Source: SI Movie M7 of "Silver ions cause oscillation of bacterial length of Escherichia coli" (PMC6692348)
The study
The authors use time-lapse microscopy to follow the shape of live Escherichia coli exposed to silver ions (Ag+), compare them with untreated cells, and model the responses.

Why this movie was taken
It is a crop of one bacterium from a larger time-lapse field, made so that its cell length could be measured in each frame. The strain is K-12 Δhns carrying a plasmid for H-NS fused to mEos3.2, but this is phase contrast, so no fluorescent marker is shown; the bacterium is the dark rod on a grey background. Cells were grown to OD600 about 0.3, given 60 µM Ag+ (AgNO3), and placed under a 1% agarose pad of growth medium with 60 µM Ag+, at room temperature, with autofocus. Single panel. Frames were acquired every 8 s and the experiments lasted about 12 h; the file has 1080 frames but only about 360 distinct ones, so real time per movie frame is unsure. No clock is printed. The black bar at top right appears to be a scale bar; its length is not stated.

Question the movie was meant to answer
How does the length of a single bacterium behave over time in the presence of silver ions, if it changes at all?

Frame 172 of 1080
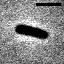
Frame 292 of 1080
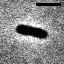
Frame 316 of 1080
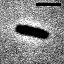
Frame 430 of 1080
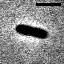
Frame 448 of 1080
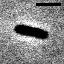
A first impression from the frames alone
Non-growing Ag+-exposed cell repeatedly lengthens and shortens by up to 9–10%. Seen: the rod is clearly long in frames 247, 308, 493 and 677 and clearly short in 277, 339 and 585–616. The swings run through many successive views, and both poles take part. Known: inserted peptidoglycan is not normally withdrawn, so growth cannot explain the shortening. The pole-to-pole change is several times larger in absolute terms than the flank-to-flank change, so an equal edge shift from focus or threshold does not explain it. Inference: the envelope reversibly gains and loses tension as water and solutes move, with no fixed period. The background predicts arrest or collapse more readily than sustained irregular swings.

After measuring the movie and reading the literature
Silver-treated bacterium repeatedly lengthens and shortens without growing
One silver-exposed E. coli cell really does lengthen and shorten repeatedly, mostly by about 6 to 10 percent over tens of minutes and narrowing slightly as it shortens, but this is the published headline result of the source paper and its cause is untested.

The cause of these swings is untested: these files hold no ion, voltage, membrane or z-stack data, and no fixed or arrested cells. What is seen is solid for one cell. I measured the silver-treated cell of M7 along a fixed axis in 540 frames. Its length made six shortening and six lengthening legs; 10 of the 12 were 5.7-10.5%, taking 15 to 131 min. Frame noise is 0.35 px against swings of about 3 px. The change appears at six grey cut-offs and at both poles.

The first account needs one correction. The cell also narrows when it shortens (r=0.84): about 9% in length and 6% in width. Poles move about 1.6 px each and flanks about 0.28 px, so a uniform edge shift is ruled out.

M4, from the same field, swings too. In the parent movie M1, all 12 tracked cells had a length range of at least 7%, but some of that is one-way shrinkage and I did not count reversals per cell. Length swings are not synchronous (mean pair correlation 0.04), which argues against whole-field focus. Against a clean reading, width (0.15) and centre darkness (0.32) are partly shared between cells, so a common optical component exists. A rod in M10, from another day, varied by only 5% before growing. One untreated cell in lag varied 2.4% over 53 min against up to 11-12% in M7 and M4, but quiet M7 windows are equally still.

Shortening by 9% in 15-24 min is hard to reconcile with wall growth running backwards. Published turgor loss shortens E. coli walls by about 9.6%, and osmotic recovery begins on a 15-20 min scale. Both fit a reversible change in volume. But the cell centre becomes slightly lighter, not darker, when short, against simple water loss, though the images are compressed and processed. Individual tilting is disfavoured because flanks narrow and pole edges stay equally sharp, but is not excluded. Plasmolysis leaves no visible polar shoulder, but might be too faint to see.

The observation is not new. It is the title result of the source paper and Fig. 1D plots this very cell. The paper also reports no fixed period and asynchrony, and explains the swings by damage against repair. I found no discussion of turgor or width. What remains is a modest addition, coupled length and width in this cell, and an alternative mechanism for others to test.

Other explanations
1) Whole-field focus or illumination as the sole cause: about 5%. Against: length pair r 0.04; background flat over frames 200-700. For a minor contribution: width pair r 0.15, centre-darkness pair r 0.32, and one pair of cells (M6a, c145) with length r 0.58. 2) Cell-by-cell tilt or lift changing apparent length: about 20%. For: asynchronous by nature; when short, flank halo rises 224 to 233 and centre darkness weakens. Against: 9% shortening by tilt alone needs about 25 degrees (inference) and should not narrow flanks or leave both poles equally sharp (edge widths 1.32/1.76 short, 1.38/1.87 long). Untestable without a z-stack. 3) Cytoplasm leaving the wall at the poles while the outer envelope stays put (plasmolysis): about 18%. Against: no visible shoulder behind the poles, and width shrinks too; an empty polar envelope may be too faint to see. 4) Damage and repair of cell material (authors' model): about 5%. Length is simply set proportional to P-D; an 8.8% loss in 15 min is hard to explain by withdrawing wall. 5) Threshold or noise: about 2%; same swing at six cut-offs.

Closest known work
Nearest: PMC6692348 (source, opened): same cell, same trace, same claim; what is left is the width coupling and the alternative mechanism, the latter untested. PMC8418109 (opened by passages): hyperosmotic removal of turgor shortens the E. coli wall, about 9.6% strain; similar size, but imposed once, no silver. PMC3325977 (opened by passages): single-cell volume loss and 15-20 min early recovery after hyperosmotic shock; imposed, one cycle. PMC5509375 (opened by passages): peptide LL-37 shortens single E. coli in phase contrast as membranes are permeabilised, presumed osmolyte loss; no repeated recovery in the passages read. Searches 20, 21, 28, 32 and 38 returned no other paper whose title or opening reports repeated silver-driven length swings.

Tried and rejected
Checked repeated frames (none), illumination (flat during swings), threshold (six levels), edge blur against length, field synchrony. First M1 tracking failed because labels were mixed up; only a check is used. M7's crop and its cell in M1 agree (length r 0.92, width r 0.82), but are the same recording, so this checks tracking only. A small debris-like object in M1 meant as a non-cell reference gave 100 missing values and moved early on; its plotted length later still wandered by a few tenths of an M1 pixel, so M1 cells with small ranges (c72, 0.80 px) are weak evidence, while M7's range is 1.86 px. Darkness as dry mass was inconclusive and leaned against water loss. M12 was not quantified because cells touch. M4 width-length r was 0.63 and M10's 0.44.

